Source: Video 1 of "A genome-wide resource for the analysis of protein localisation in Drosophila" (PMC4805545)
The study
The authors build a library of large genomic clones in which fly genes carry a C-terminal GFP tag, insert many of them into flies as an extra gene copy with most of its own regulatory DNA, and examine where the tagged proteins are found in several tissues and stages.

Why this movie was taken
To test whether a tagged line can be filmed live in the whole embryo by light-sheet microscopy (SPIM). The embryo carries Nrv2-GFP (line fTRG937); Nrv2 is a subunit of the Na+/K+ transporter. The single grey channel shows GFP. Five views were taken with a 20x lens, combined and deconvolved. Four sections of the same embryo are shown: lateral (top left), transverse (top right), dorsal (bottom left), ventral (bottom right). Fluorescent beads were added to the surrounding agarose for registration. One stack every 15 min, clock in hh:mm from 00:00 to 11:30, 25°C. The caption calls the embryo stage 12; the exact starting stage is unsure. Scale bar 50 µm per caption, though embryo size suggests it may be longer.

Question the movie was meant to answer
Where is Nrv2-GFP found in the living embryo, and does its level or distribution change over time?

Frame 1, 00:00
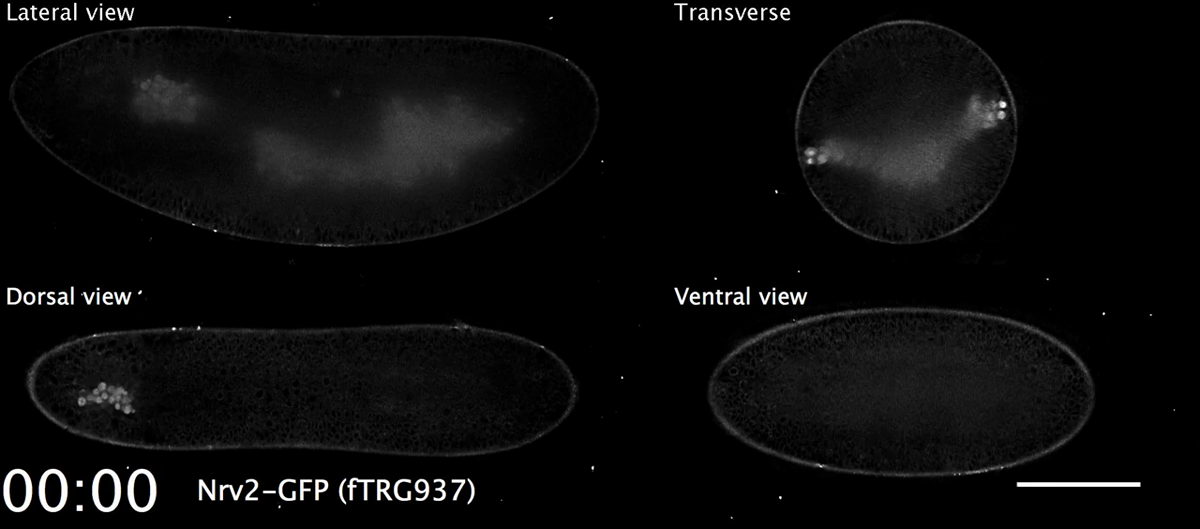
The system is a whole fly embryo making a tagged Nrv2, a β subunit of the Na+/K+ ATPase. β subunits help the catalytic α subunit reach the plasma membrane, where the pump exports three Na+ for two K+. From other work, Nrv2 also supports septate junctions, independently of pumping (PMC12125057), and is prominent in epithelia and glia. The extra GFP copy carries most of its native regulatory DNA, so the movie probes when and where cells build up this protein.

At the start, the embryo has little Nrv2-GFP. Superficial cells show only faint outlines around dark interiors, consistent with a small membrane pool. The central yolk glows diffusely and probably autofluoresces; the thin outer rim is probably largely the vitelline envelope. Neither is good evidence of Nrv2.

The yolk is sandwiched between dorsal and ventral tissue, and small cells cover the back, which suggests a germ band that is still extended, before or early in retraction. Bright, round bodies lie at both flanks, where arms of the central yolk reach the surface, and a dorsal cluster of the same bodies lies near one end. Their continuity with the yolk makes yolk granules the best reading; germ cells would be expected inside the embryo, near the posterior midgut. No tissue yet stands out as clearly Nrv2-rich.

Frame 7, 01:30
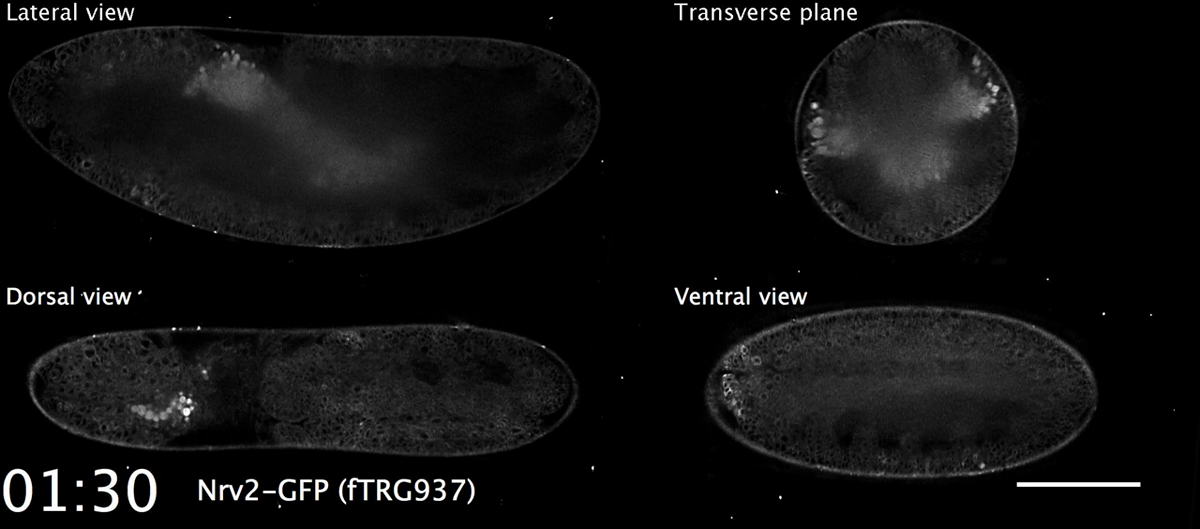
The germ band is now retracting, so its dorsal tip is pulling back from the head toward the tail. A narrow gap behind the head appears at 00:30–00:45, spans the back by about 01:15 and is wide by 01:30. The thin amnioserosa probably covers it, with too little Nrv2-GFP to resolve its cells yet. In other work, amnioserosa pulling and germ-band cell shape changes drive retraction. Yolk shifts out of the posterior and forms a continuous mass reaching the dorsal gap, probably displaced by the moving tissue.

The bright bodies stay with this yolk on both flanks instead of travelling tailward with the germ band, as yolk granules would.

Meanwhile, epidermal outlines sharpen gradually, to nearly twice their starting brightness along the flanks, while the deep yolk hardly brightens. That suggests real Nrv2 build-up at membranes. A ventral cell group near the head brightens most; these may be gnathal epithelium or haemocytes.

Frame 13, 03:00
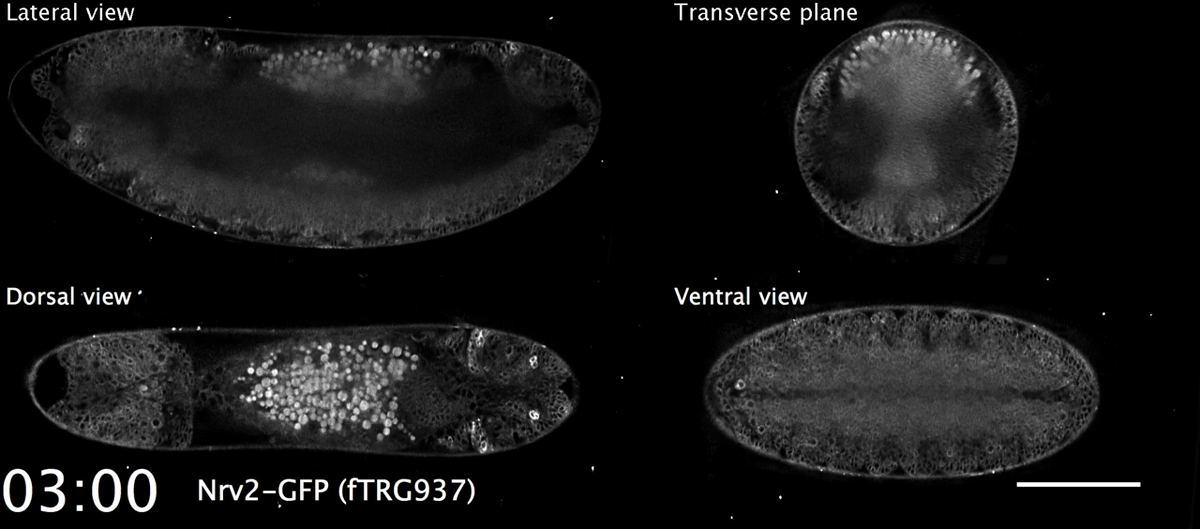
The germ band finishes retracting, taking the embryo to about stage 13 and leaving the yolk exposed beneath the back. The retreating tissue edge moves quickly until about 02:15, then settles near the tail. Yolk granules follow it, and the two flank clusters merge into one dorsal mass. Large, faintly outlined cells just behind the head, resolved by 02:30–03:00, are probably the amnioserosa that covers this yolk; it carries some Nrv2-GFP, but little. A dome of small, faintly outlined cells, with a slit-like lumen at 02:15, is left between yolk and tail and is probably hindgut.

The head now draws away from the front of the vitelline envelope at 02:45–03:00, perhaps as head involution begins. The bright ventral head cells largely leave the section, so their fading need not mean lost protein.

Epidermal membranes become clearer, and paired groups of cells near the tail gain strong outlines from about 02:15. These could be forming posterior spiracles, though sections alone cannot settle it. Ventrally, dark spaces open beneath the epidermis, and the deeper tissue, probably nerve cord, forms two faintly labelled bands beside the midline. Nrv2 is thus building up unevenly.

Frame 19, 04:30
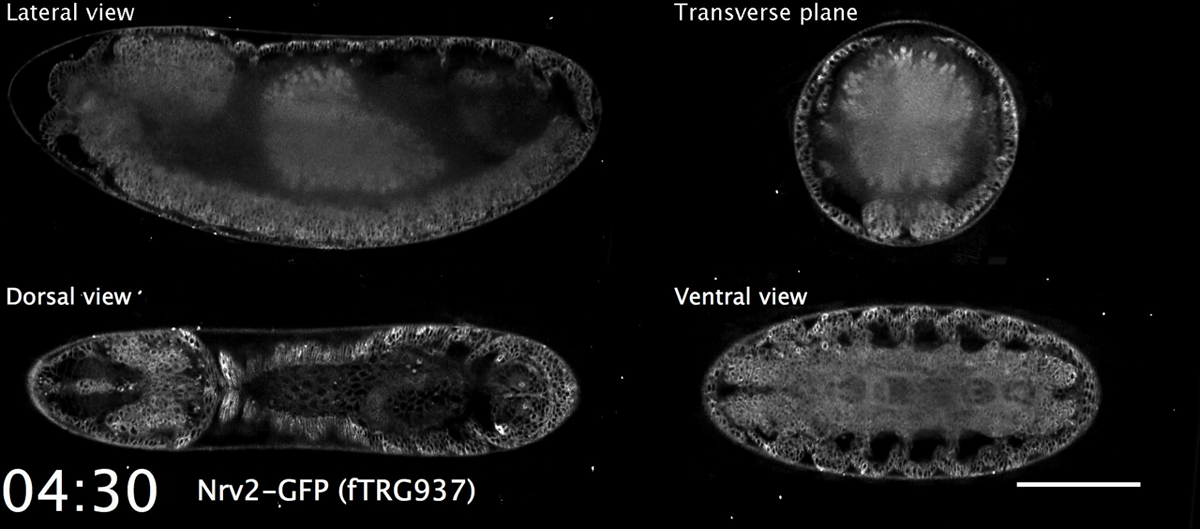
The embryo is now in dorsal closure, around stage 14. The lateral epidermis enters the dorsal section at 04:15, and by 04:30 its two sheets nearly meet behind the head. Its cells are stretched toward the dorsal midline and strongly outlined by Nrv2-GFP. In other work, amnioserosa contraction and a leading-edge actin cable draw these sheets together. The large polygons of the probable amnioserosa fill the gap between them, still much fainter than the epidermis.

Yolk granules leave the back gradually until 04:00 and are gone from this section by 04:15, while the yolk becomes a compact, deeper mass. The midgut is probably enclosing it, although its wall is not clearly resolved.

The nerve cord separates into two rounded halves beneath widening, segmentally repeated spaces. By 04:00–04:30 faint cross-bands and thin lengthwise lines frame darker midline blocks. The bands are probably the first commissures and axon tracts, and the blocks the spaces between them. Nerve cord and epidermal membranes gain Nrv2-GFP. The yolk's glow also rises as it compacts, so it cannot serve as a steady reference here; the sharper membranes are the better evidence for build-up. The brain lobes also round up as the head withdraws further.

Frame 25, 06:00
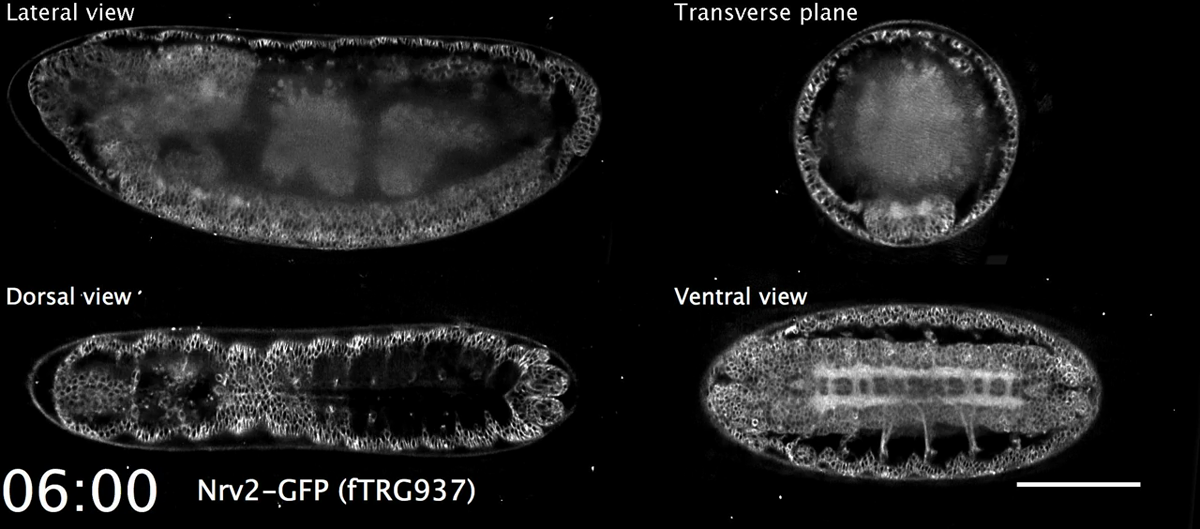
Dorsal closure nears completion as the nervous system begins to stand out by its Nrv2. The epidermal sheets zip rapidly tailward: the front half is joined by 05:00 and little gap remains by 05:15–05:30, although the section then passes beneath the rear of the back, so the last seam is not seen. The stretched cells become more compact. Fine midline lines beneath the trunk may be heart cells. The dorsal head fold advances over the brain as head involution proceeds, while rounded paired structures at the tail strengthen the posterior spiracle reading.

In the nerve cord, the neuropil ladder of two longitudinal tracts and crossing commissures is clear by 05:00–05:15 and strong by 06:00. Dense axon membranes, Nrv2-rich glia or both could supply the signal. Peripheral nerves span to the body wall, on both sides from about 04:45; a tilted section probably explains why one side dominates by 06:00.

The cord has also begun to condense: the repeat between commissures, steady until about 05:15, is some 12% shorter by 06:00. In other work, condensation starts at stage 15 (PMC10390342).

The yolk-filled midgut notches ventrally at 05:45 and shows two lobes by 06:00, probably as visceral muscle makes the middle constriction, which comes first in other work, at stage 15 (PMC9275821).

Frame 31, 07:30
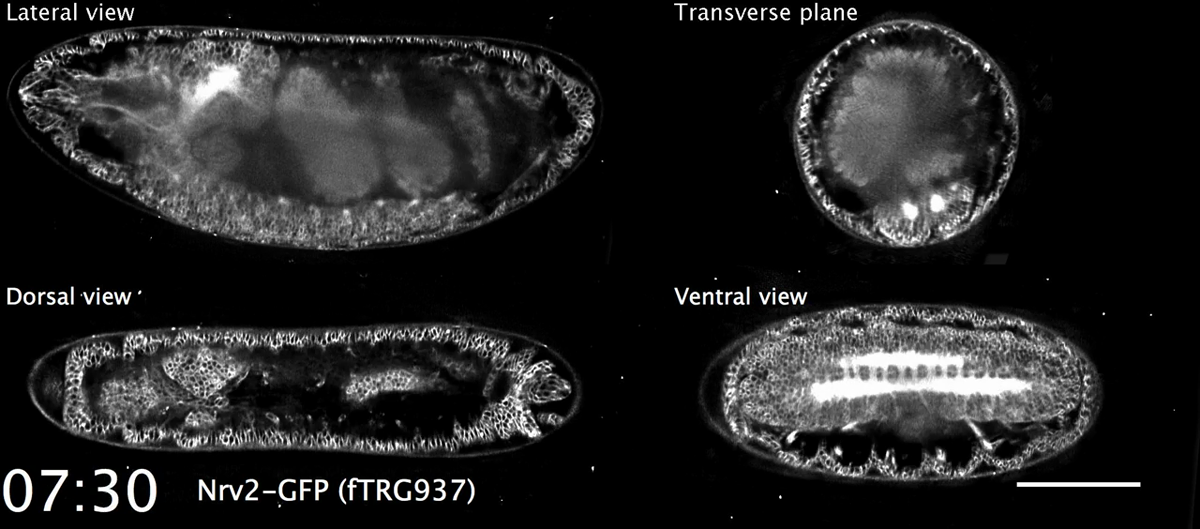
The central nervous system is now shortening while concentrating Nrv2-GFP in its neuropil. The repeat between commissures falls from about 12% to about 36% below its 05:15 length, and the cord's rear end, curled round the tail until 06:30, no longer reaches it by 07:30. In other work, this early condensation runs from tail to head and depends on assembling collagen IV (PMC10390342).

The tracts and commissures brighten quickly by 06:30, and the tracts saturate the display by about 07:00, hiding any later rise. The brain core follows, emerging around 06:30–06:45 and shining strongly by 07:15, and Nrv2-rich strands run into the head by then. Growing axon membrane, increased Nrv2 synthesis or glia could contribute. Packing alone is a weak explanation, since early condensation conserves cord volume in other work. Pump supply for future electrical activity is a plausible purpose. Epidermal outlines rise only modestly, so the steep build-up is tissue-specific.

The embryo probably rolls inside its envelope: the cord tilts from 06:45, by about 25° at 07:15, and is easing back at 07:30. This cuts one tract short and makes one brain lobe dominant, but they need not differ in Nrv2.

The midgut shows four bodies at 06:15, fitting two further constrictions after the middle one. A curved dorsal tube, probably hindgut, enters the section by 07:15–07:30.

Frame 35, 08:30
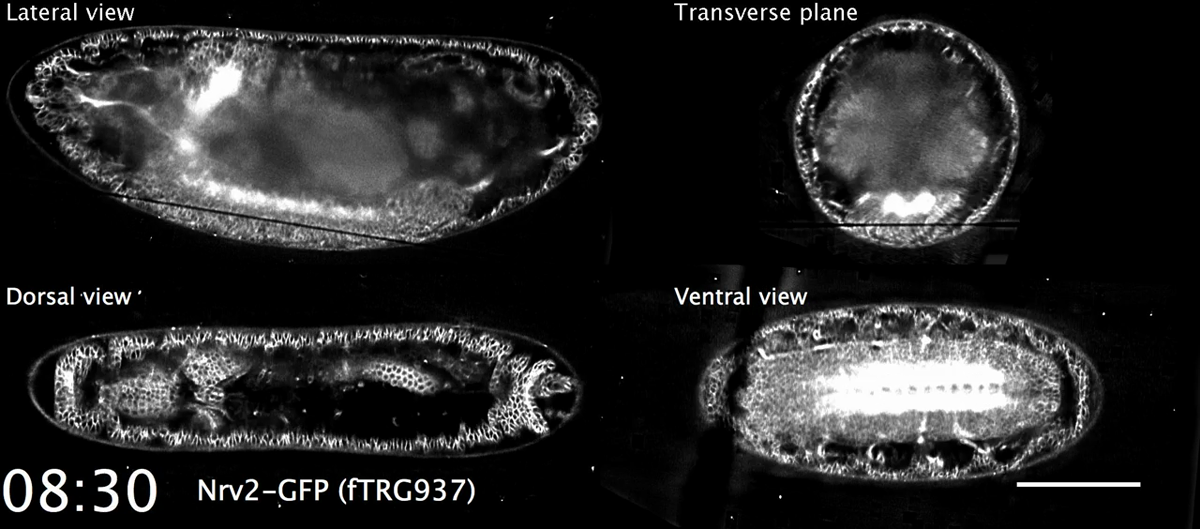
The embryo is probably beginning to twitch, suggesting stage 16 to early 17. After the roll eases by 07:45, its nerve cord shifts sideways at 08:00, back at 08:15 and out again at 08:30, and its tracts look doubled at 08:00, as if the animal moved while the views were being taken. That irregular to-and-fro fits body movement better than steady growth, although passive rolling remains possible. In other work, the first twitches, at stage 16, arise in the muscles themselves, and nerve-driven contractions start about two hours later (PMC3631234), so this movement need not mean that the nervous system is active. A slight tilt of the cord persists, but both tracts are in section and carry similar Nrv2, supporting the earlier view that the asymmetry came from tilt. The filled-in look of the neuropil at 08:00 and 08:30 reverses at 08:15, so it probably reflects movement rather than new commissures; saturation still hides any further rise.

Cord shortening slows, with the commissure repeat only a little below its 07:30 length. Nrv2-rich nerves run to both flanks and strengthen in the head; others appear near the tail by 07:45 and reach it from the cord's rear at 08:15. The hindgut's crisp polygonal outlines show that Nrv2 also marks an internal epithelium. The midgut's lobes rearrange into one large mass and smaller rear profiles, consistent with continued constriction and coiling.

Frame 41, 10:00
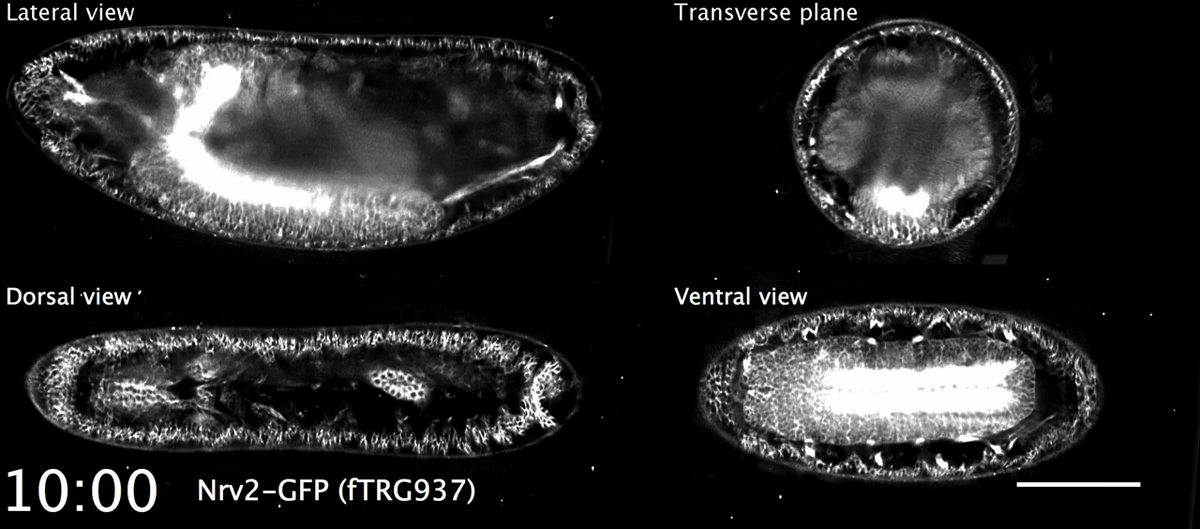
The nerve cord keeps condensing: its rear end draws steadily forward, widening the gap between cord and tail, by roughly 5% of the embryo's length over this interval. Long Nrv2-rich nerves span the gap, as expected if nerves stay attached to the tail while the cord shortens. In other work, collagen IV laid down largely by haemocytes drives the early phase (PMC10390342), with contractile neurons and glia also implicated (PMC9905486); none can be tested here.

The embryo keeps moving. The brain lobe that has dominated the dorsal section shrinks at 08:45, the two look similar at 09:00, and the other dominates by 09:15, fitting side-to-side rolling or muscle twitches. The sudden appearance of a continuous tract from brain to cord at 09:00 coincides with the cord shifting sideways and is therefore mostly a changed section. However, saturation broadens over the interval, so Nrv2 is probably still accumulating in the neuropil. Signal around the cord's cell bodies also climbs from about 08:30, though haze from the saturated neuropil could add to it.

The head moves forward again into the space inside the envelope by 10:00, about as far as it lay at 07:00; body-wall muscle could do this, but so could slow lengthening. Hindgut and epidermal outlines persist without a comparable rise.

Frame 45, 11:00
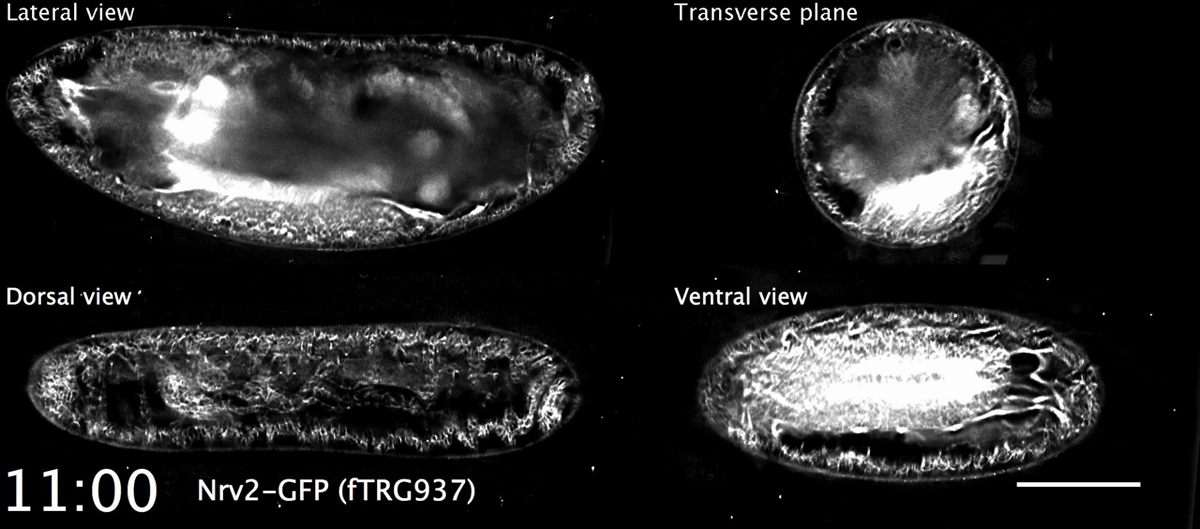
The embryo is now moving strongly, as expected once nerve and muscle work together around stage 17. Its cord shifts slightly at 10:30, nearly recentres at 10:45, then swings well toward one flank by 11:00. So large a displacement after a partial return fits muscle-driven rolling better than growth. The roll takes the brain-cord link and hindgut out of their sections, so their apparent loss is not lost Nrv2.

The cord keeps condensing: its rear end creeps forward through 10:45, and by 11:00 several Nrv2-rich nerves fan from it toward the tail. Nrv2-GFP keeps brightening around cell bodies outside the neuropil and is strong there by 10:30, in transverse section too, so part of this rise is probably real. Cortex glia wrapping neurons or the neurons' own membranes could supply it. Midline gaps reappear at 11:00, however, so the filled-in neuropil depended partly on the section.

More rounded gut profiles appear through 10:45, consistent with midgut coiling.

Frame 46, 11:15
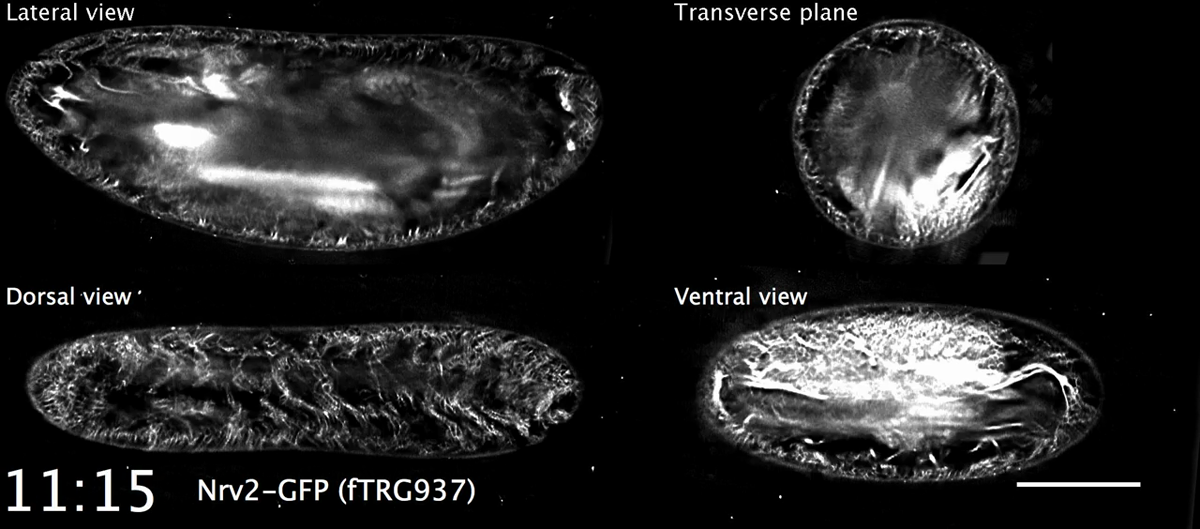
The embryo keeps rolling and probably twisting, as expected when stage 17 body-wall muscles contract strongly. Its nerve cord swings further toward the flank it reached at 11:00, so the lateral section now catches a straight tract and a second short band instead of the cord's full depth. The bright, parallel streaks in the transverse and ventral sections may be nerves, but movement between the combined views could also smear or double them.

The dorsal section now grazes the epidermis, whose Nrv2-rich membranes form wavy, oblique bands, probably segmental folds skewed by twisting. Short, bright spikes appear at intervals along the ventral body wall; these may be folds, muscle attachment sites or sensory organs.

Nerves still arc from the cord's rear to the tail. Nrv2 stays strong among ventral cell bodies but looks dimmer there laterally, so the section affects that signal and no new change in Nrv2 level can be claimed.

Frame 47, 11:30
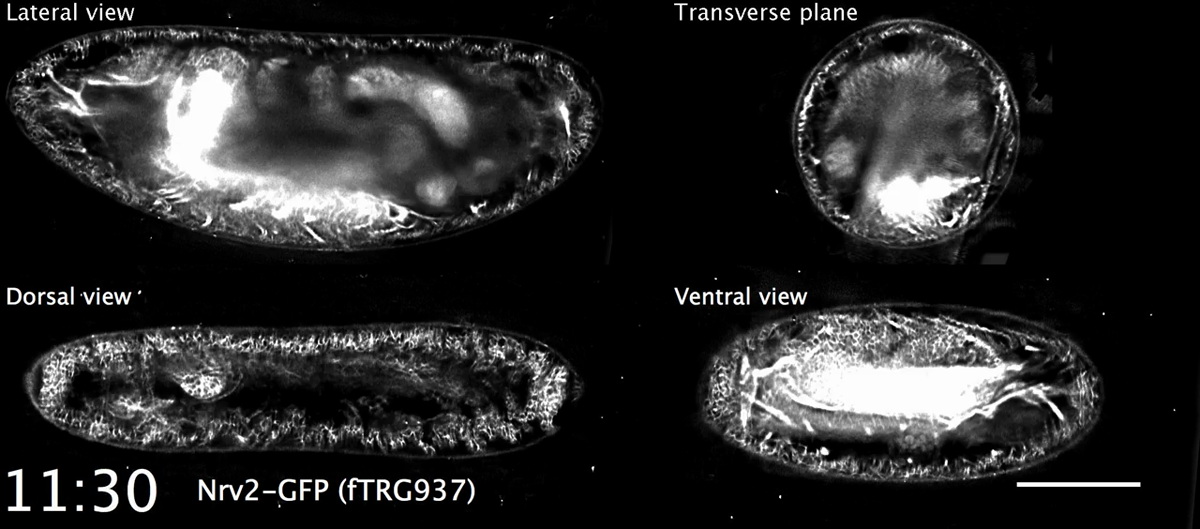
The embryo rolls most of the way back, as an animal driven by stage 17 muscle contractions would. Its nerve cord returns from the flank toward the ventral midline, and one lateral section again holds brain, connecting tract and cord as a continuous L. Recovery within 15 minutes confirms that their earlier loss was a change of section, not of Nrv2. The separate bands at 11:15 were therefore oblique cuts, perhaps smeared by movement.

The cord remains condensed, ending well short of the tail, with Nrv2-rich nerves fanning from its rear on both sides. Other nerves run from the cord toward the ventral body wall. Strong signal around the cord's cell bodies returns laterally, so the dimming at 11:15 was sectional and the rise that began near 08:30 has held; cortex glia or neuronal membranes could supply it. Rounded gut coils reappear, but yolk autofluorescence may contribute to their glow.

Over the movie, Nrv2-GFP goes from faint epithelial outlines to stronger, persistent epidermal and hindgut membranes, with by far its greatest build-up in the nervous system, although saturation hides the final level.

